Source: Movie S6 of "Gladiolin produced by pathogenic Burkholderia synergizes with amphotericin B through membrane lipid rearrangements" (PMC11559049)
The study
The authors test how gladiolin, made by Burkholderia gladioli, acts alone or together with antifungal drugs on fungal pathogens, and use artificial lipid membranes to examine what the compounds do at the membrane.

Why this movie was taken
It is one of a set of atomic force microscopy (AFM) time courses comparing treatments. No cells are filmed. The sample is a supported lipid bilayer of POPC:ergosterol (80:20) on a mica disk, in buffer, with 10 µg/mL gladiolin and 10 µg/mL natamycin (a short polyene) added together. Single panel, top view. Colour reports height, not fluorescence: darker is lower, brighter yellow is higher. Black spots are areas where the bilayer did not form. The untreated bilayer is about 4.2 nm thick. The field is 5 × 5 µm; scale bar 1 µm. Drug treatments were tracked for 120 min; no clock is printed and the frame interval is not stated.

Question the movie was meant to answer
Does the surface of the bilayer change over time with gladiolin and natamycin together, and if so, how, where and when?

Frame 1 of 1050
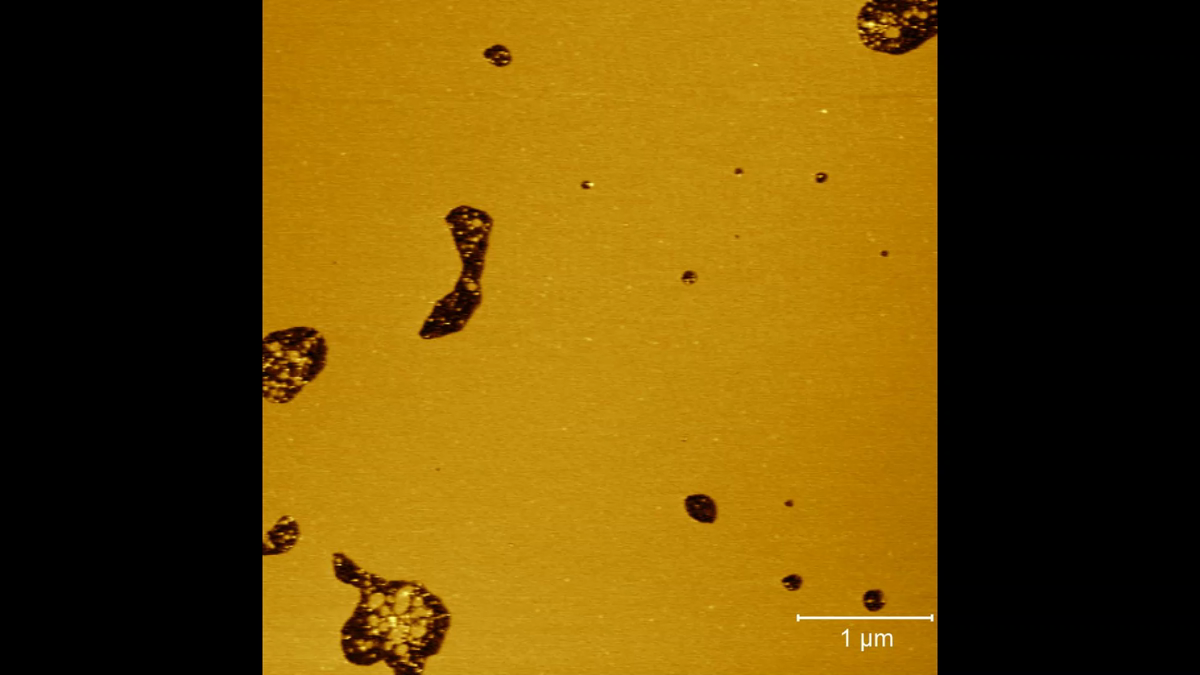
The membrane is a stripped-down stand-in for a fungal plasma membrane: two leaflets of POPC, a fluid phospholipid, with about one molecule in five being ergosterol, the sterol that orders and thickens fungal membranes and that polyenes recognise. It rests on mica, probably over a thin water film, so its lipids should still diffuse sideways, and with no proteins or metabolism any change must come from lipids, drugs, buffer exchange or the tip. In other work, natamycin binds ergosterol without forming the ion-permeable pores attributed to amphotericin B (PMC4911417). Gladiolin is best known as an inhibitor of bacterial RNA polymerase, so a direct membrane role is not a given. The experiment asks whether the pair thins, roughens, perforates or strips the bilayer, or builds material on top.

This opening scan shows the bilayer before the drugs go in, so it is the movie's own baseline. The bilayer is intact and nearly uniform in height, with no broad raised or sunken domains, as expected if ergosterol is mixed evenly through POPC. Its gaps, from tens of nanometres to almost a micrometre across, are sites where it never closed. The larger ones hold small islands at about bilayer height, probably lipid patches or vesicle remnants that failed to fuse. Sparse bright specks and a few tiny dark dots are therefore features of the untreated sheet, probably lipid debris and small defects, and not drug.

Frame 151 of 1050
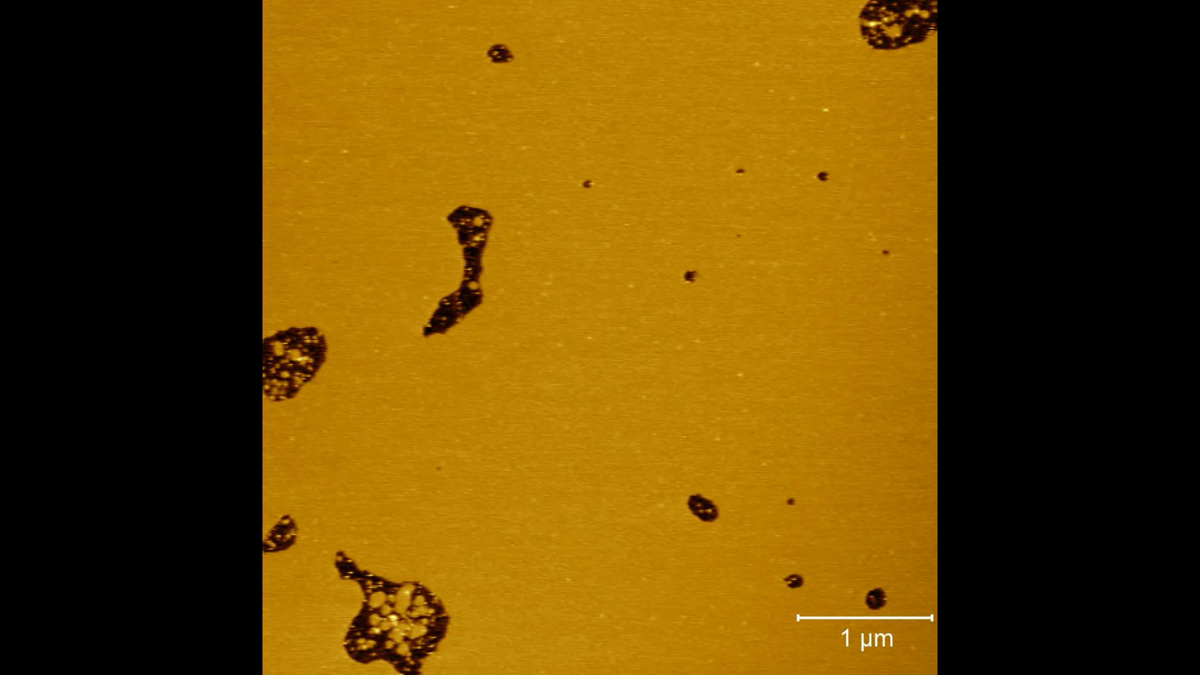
The drugs are added during this interval, and the bilayer's edges then advance into its gaps, so the membrane covers more mica. Before addition the sheet was stable: two untreated scans agree to within about 1% in gap area. In the first scan after addition every gap that lies wholly in view has already shrunk, about 9% in total, and the total is about 11% down by the end. The elongated gap has lost about 17% of its area, most clearly in its lower lobe, and the oval gap about 22%. The largest gap has lost about 9%, which is a rim advance of roughly 14 nm, similar to the others. Rims that were smooth have become finely scalloped.

If line tension alone were closing the gaps, it should smooth and round their edges. The scalloping suggests instead that the margin is growing unevenly. Drug inserting among the lipids could enlarge the sheet's area, but exchanging the liquid could also disturb the membrane or the tip, and the bilayers in the solvent-only film of this set close small gaps too. The timing fits the addition, but does not prove drug action. The continuous bilayer stays flat, with no new holes or raised domains, so there is no sign yet of perforation or lipid stripping.

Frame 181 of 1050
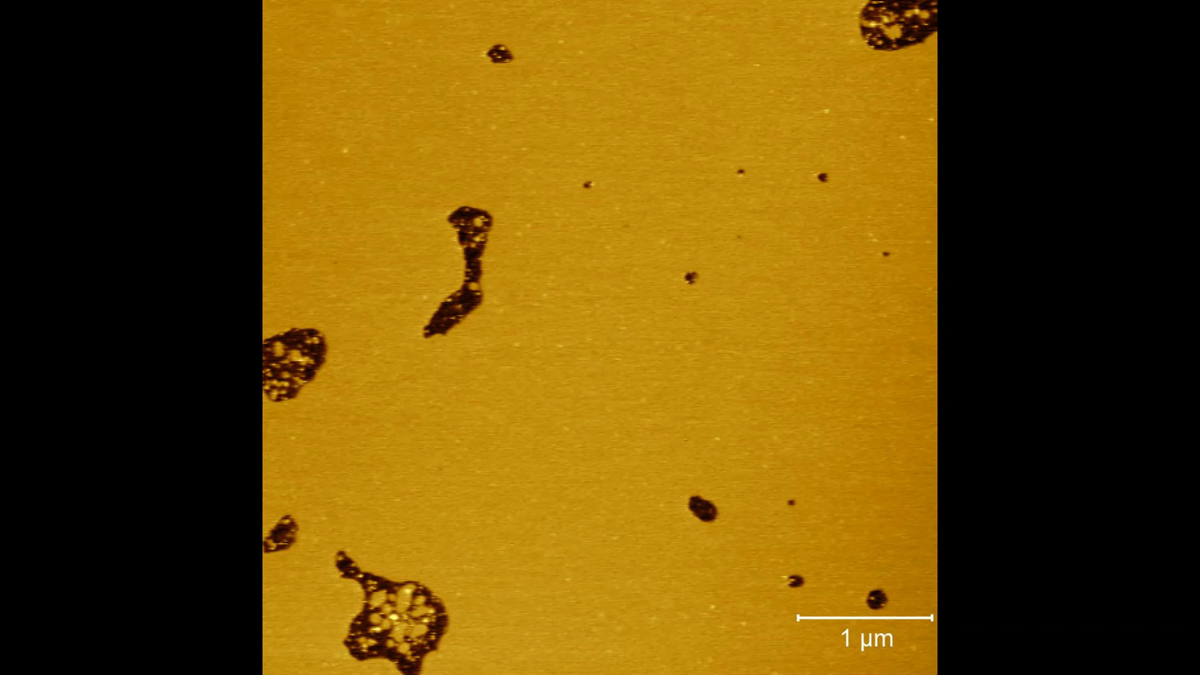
The bilayer's margin is still creeping inward, but more slowly than just after the drugs went in: the gaps together lose about 3% more area. The elongated and lowest gaps lose 2-3%, too little to change their outlines, while the oval gap and one of the small pits shrink more clearly. The main lipid islands stay in place without merging into the surrounding sheet. Some rims look less jagged than before, which weakens my case that scalloping reflected uneven growth or drug at the edge.

The continuous membrane remains flat and free of raised domains. One tiny, shallow dark dot now lies between the elongated gap and the small mid-field pit, at the site of a former faint bright speck. It could be a defect left when loosely held material came away, but one scan at the resolution limit cannot settle that. The sheet's slight, uniform brightening is more likely a shift in height levelling than thickening. Gladiolin and natamycin may already be binding, but any binding has not visibly reorganised the lipids.

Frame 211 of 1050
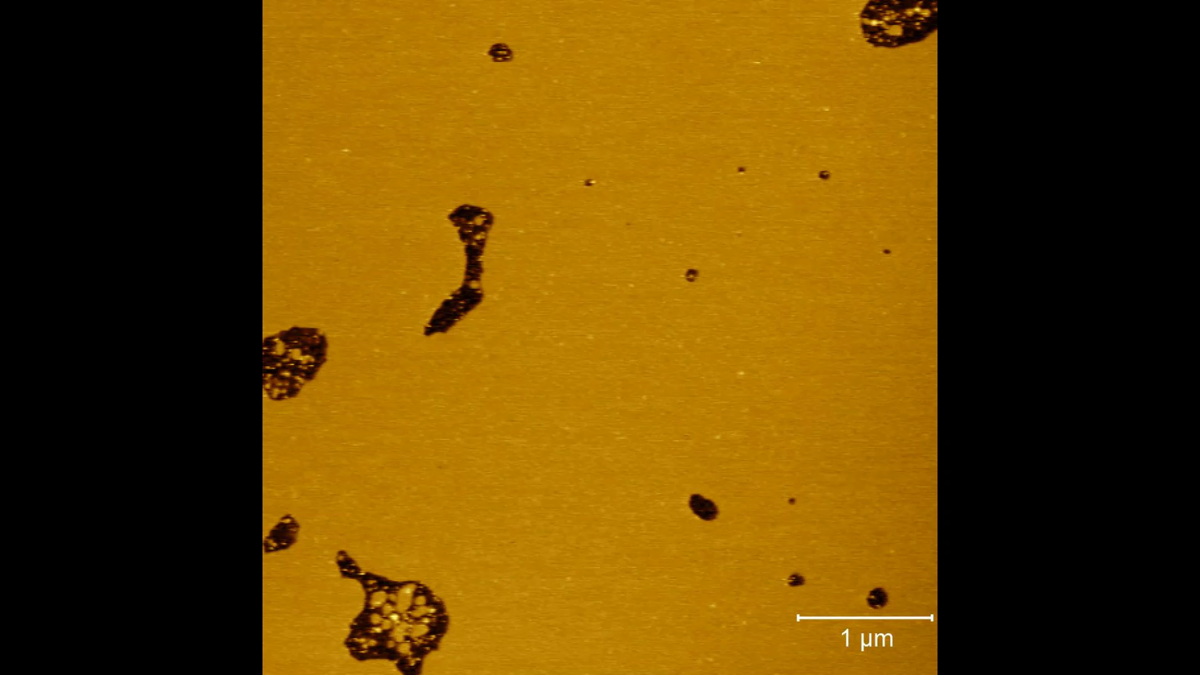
The continuous bilayer stays essentially unchanged: the total area of its gaps holds steady and no raised domains appear, so gladiolin and natamycin are still not visibly perforating it or stripping lipid. The elongated gap alone narrows by about 4%. The tiny dark dot between it and the mid-field pit is still there, so it is probably a real, stable defect. The sheet's slight brightening has reversed, which supports a levelling shift rather than thickening.

The clearest activity is inside the gaps. In the gap at the left margin, some small islands near the upper right rim are fainter or gone, while its larger patches remain. The largest gap's broad islands also persist. Several of the smallest pits now show a raised centre ringed by a dark rim. Small lipid patches or drug–lipid aggregates probably hold weakly to mica and can shift, dissolve or be nudged by the tip, whereas large patches are better anchored. These changes are near scan resolution, so I would not yet call them a drug effect. The margin advance that followed drug addition has nearly stopped, so it may have been a brief adjustment of the bilayer edge.

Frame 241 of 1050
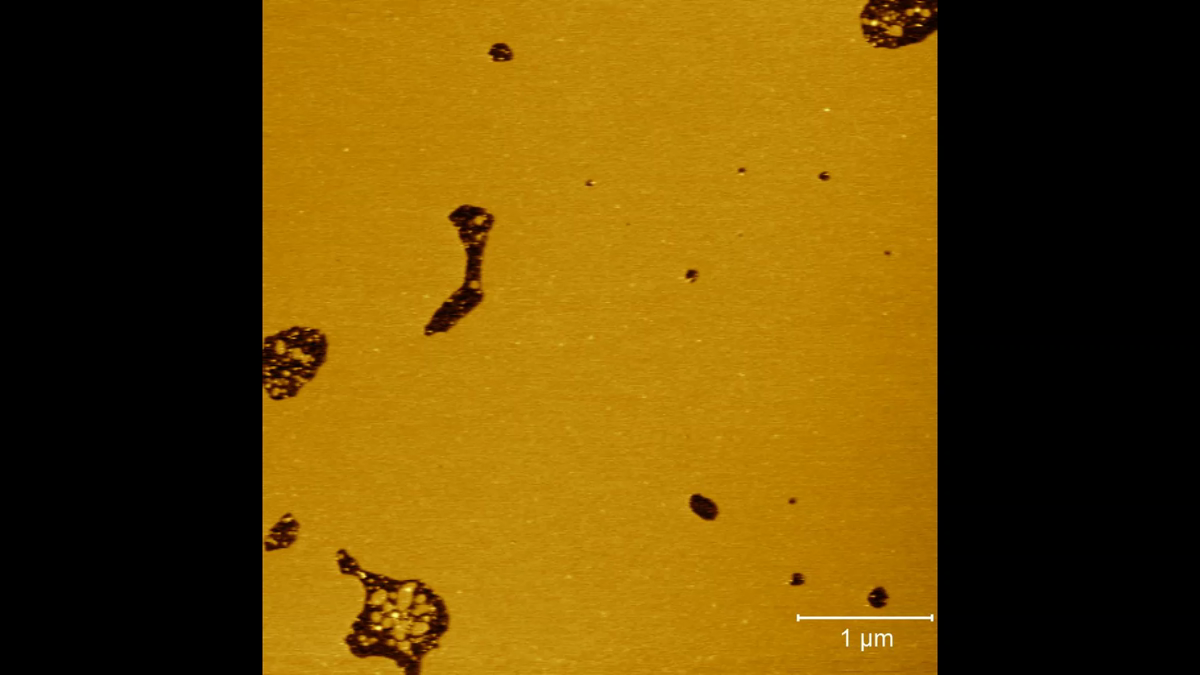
The bilayer nearly holds steady, with its margin creeping in by another 2% or so of gap area. The gaps now cover about 16% less area than before the drugs went in. The flat sheet between them gains no convincing new pits or raised domains, so gladiolin and natamycin still show no sign of perforating it, stripping lipid or separating ergosterol-rich regions.

In the gap at the left margin, small raised spots again line the upper right rim where they had faded, and the smaller gap below it also looks more speckled. Meanwhile, several small pits have lost much of their raised centres. My earlier suggestion that small patches were dissolving or shifting now looks weak: these details come and go, most likely because the tip resolves narrow, deep spaces inconsistently, though loosely held lipid or drug aggregates could also move.

The larger islands persist without joining the sheet, so they are probably well anchored to the mica. Drug may still be binding ergosterol, since modest binding need not alter the height of a fluid bilayer enough to show here.

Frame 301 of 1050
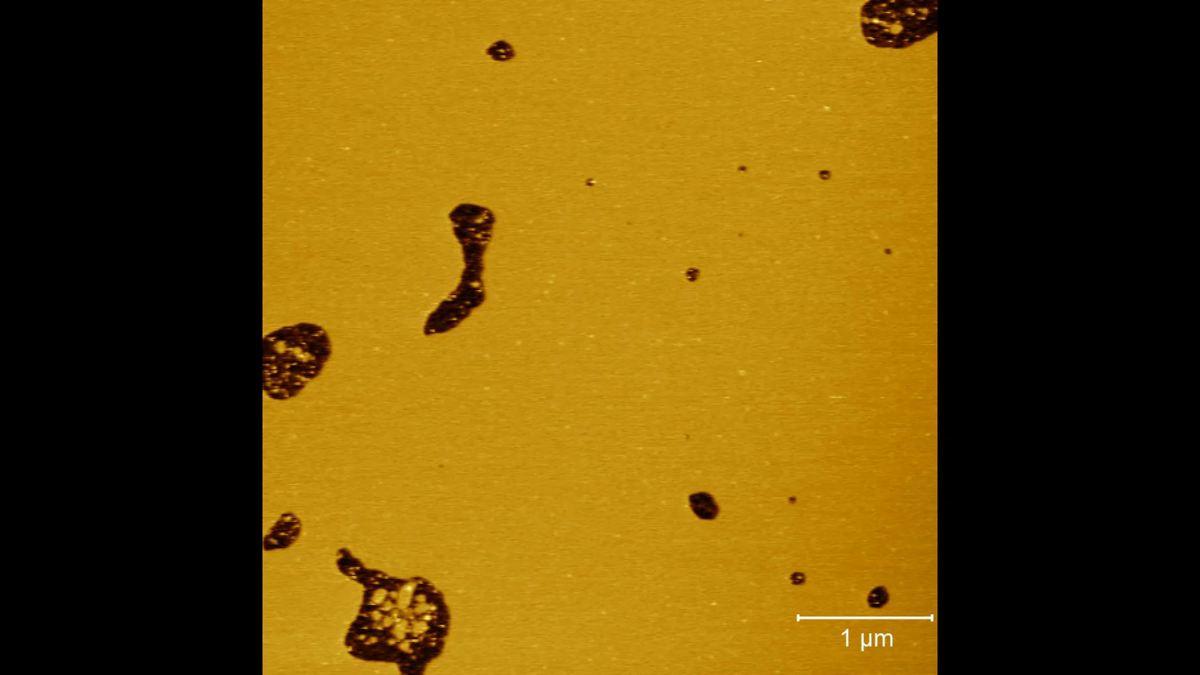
The bilayer's margin is now pulling back and smoothing around most gaps, undoing nearly all of the advance that followed drug addition. Total gap area rises from about 84% to 98% of its untreated value, with most of the change late in this interval. The lowest gap has lost much of its pinched, scalloped outline: the bilayer has receded from its left flank and lower rim, and the neck of its side arm is wider. The elongated gap's waist and lower lobe are also broader, and the gap at the left margin is rounder.

Line tension, the energy cost of exposed lipid edge, would smooth the rims, but retreat also needs lipid to leave the margin, pack more tightly or spread elsewhere. The drugs could be condensing or extracting lipid, though this movie alone cannot show that. Rims are imaged slightly more sharply than before, so a changed tip may add to both the earlier advance and this reversal. It cannot explain everything: the retreat is uneven along each rim, and the elongated gap widens over successive scans instead of in one step.

The sheet itself stays flat. Its few dark dots, including the one that appeared between the elongated gap and the mid-field pit, stay small, so there is no spreading perforation.

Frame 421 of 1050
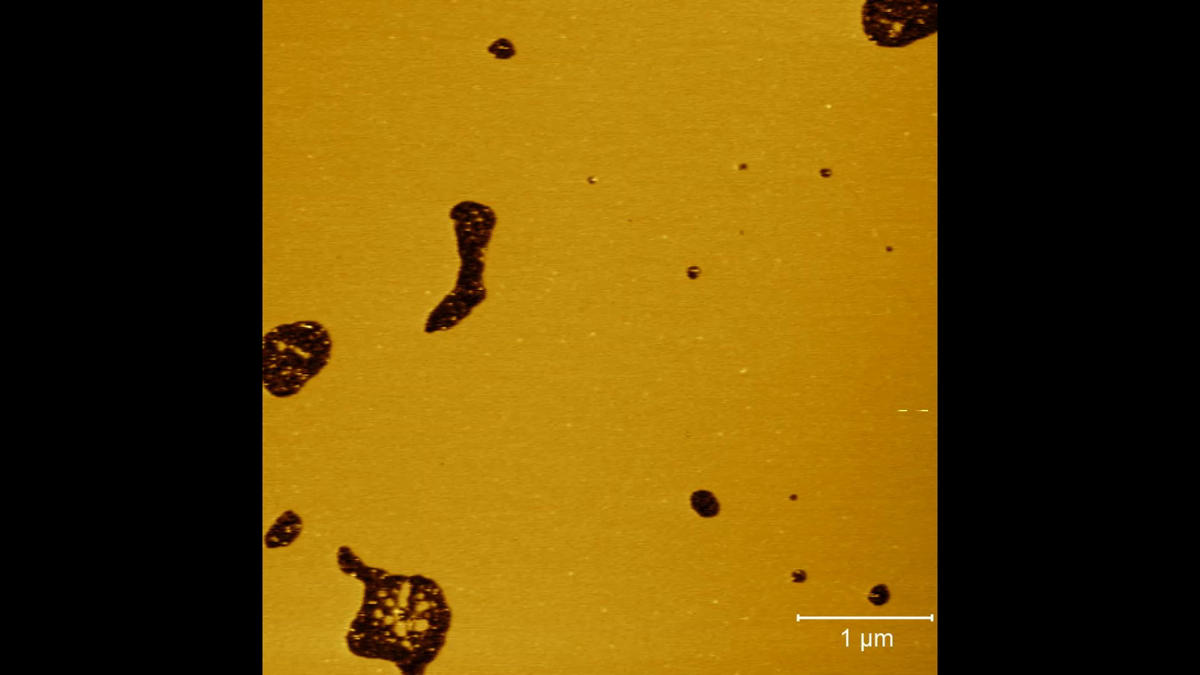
The isolated lipid islands inside the gaps are wearing away, while the continuous bilayer stays flat and its margin steadies. In the gap at the left margin, several broad patches dwindle step by step to a narrow strip and scattered specks. The lowest gap still holds a cluster of islands, but these now cover a little over half the area they had at the start of the interval. The gap at the upper right corner and the elongated gap also lose most of their patch material. The loss keeps one direction, unlike the earlier flicker of small spots, so I was too quick to call these larger islands well anchored.

Small islands have much edge for their area, so their lipid is probably easier to lose to solution, to drug, to the main sheet or to the scanning tip. Ergosterol extraction by natamycin would fit, but the movie cannot separate these routes.

The margin's retreat ends early in the interval, with total gap area back at about its untreated value, and then turns into a barely visible inward drift. The oval gap becomes a little rounder, consistent with line tension. The faint dark dots mostly persist in place without growing, so they may be real tiny defects, but there is no spreading perforation.

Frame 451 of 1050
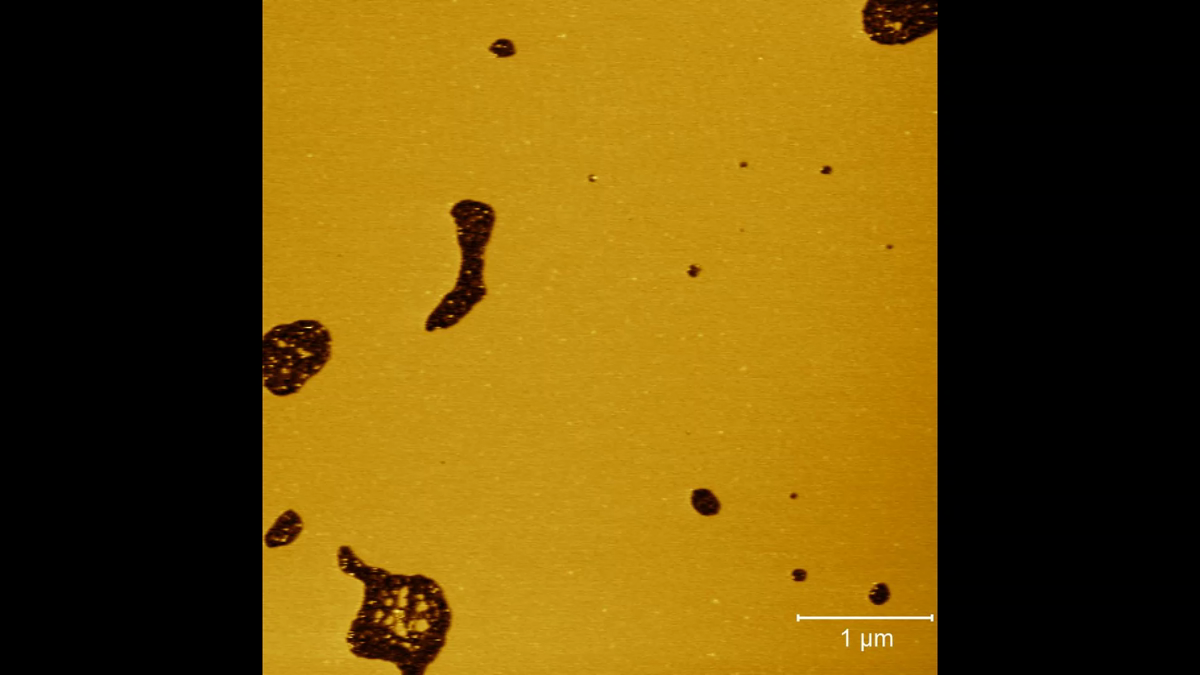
The bilayer is close to steady: the elongated gap narrows slightly, but the other margins hold and the continuous sheet stays flat, with no new holes or raised domains. Gladiolin and natamycin together are still not visibly perforating it.

The lipid remnants inside the gaps keep shrinking as they rearrange. In the lowest gap the cluster loses about another fifth of its area, while its surviving islands look more ragged and partly joined. In the gap at the left margin, the last narrow strip has broken near its middle into two pieces, with scattered specks around them. Neighbouring islands may be merging, or the tip may be pushing them together, but rearrangement alone would conserve their area, so lipid is still leaving. The finest details, including the break in the strip, are within scan-to-scan flicker.

The dark dot between the elongated gap and the mid-field pit has nearly faded from view while others persist. It may be filling, or the tip may simply be failing to resolve it.

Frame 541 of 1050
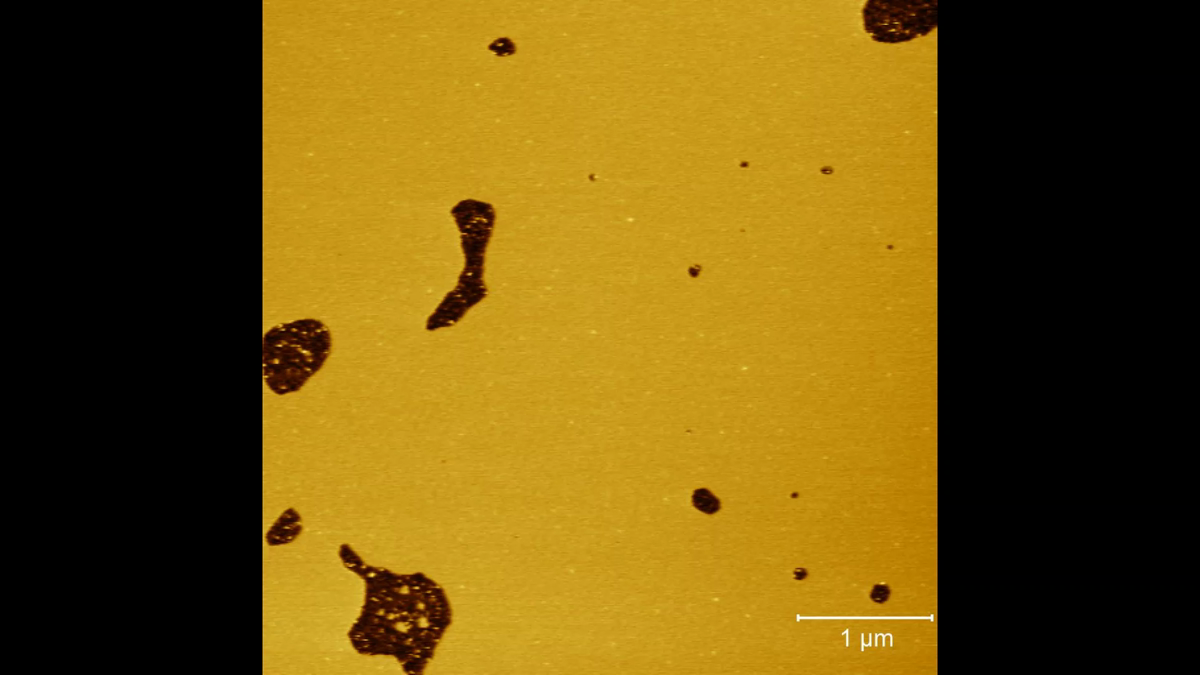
The lipid islands stranded inside the gaps continue to disappear, while the sheet around the gaps has begun to spread slowly inward again. In the lowest gap, the ragged cluster separates into rounded islands, then shrinks to a few small spots, losing about 60% of its area scan by scan, fastest early in the interval. In the gap at the left margin, the strip I described as broken looks continuous again before fading to a broken line of specks, so that break was probably scan flicker.

Total gap area falls by about 6%, shared among the elongated, oval and lowest gaps. The sheet could be taking up island lipid by some route, since large lipid areas tend to grow at the expense of small ones with more edge. But the islands are not seen touching it, and loss to solution, drug aggregates or the tip remains possible.

One event in the sheet stands out. The tiny dark dot between the elongated gap and the mid-field pit is replaced early in the interval by a bright raised spot, which then stays. Lipid, drug or debris has probably lodged in the defect. The rest of the sheet stays flat, so if gladiolin and natamycin are removing lipid, they are sparing the continuous membrane.

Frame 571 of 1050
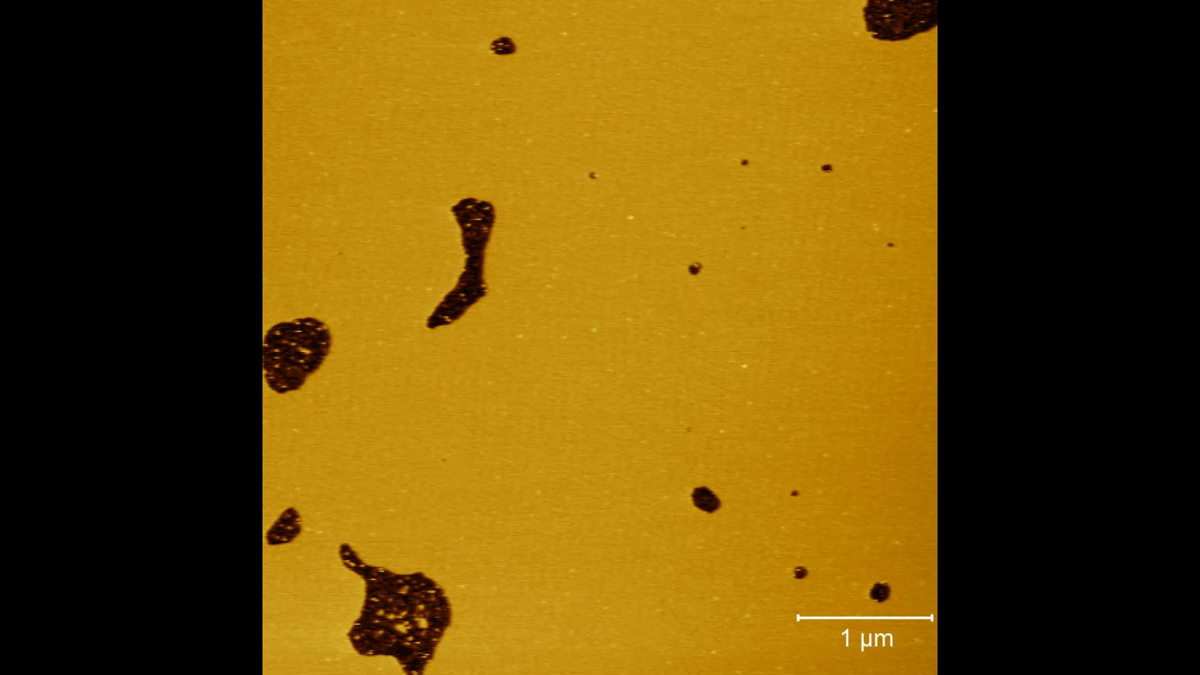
The bilayer is almost unchanged. Its gap margins keep their outlines, and the continuous sheet stays flat, with no new pits or raised domains. Gladiolin and natamycin together still show no visible perforation or stripping of it; a slight, uniform darkening is most likely another levelling shift rather than thinning.

The stranded lipid may still be dwindling slightly. In the gap at the left margin, the broken line of specks is reduced to a short central remnant and scattered dots, while the lowest gap keeps a few small islands, somewhat less distinct than before. This continues the direction of the earlier loss, but much more weakly and close to scan flicker, as the small pits gaining or losing raised centres show. With most of the broad islands already gone, little weakly held lipid probably remains to be lost. The survivors could be better-anchored lipid or drug–lipid aggregates, which height alone cannot distinguish.

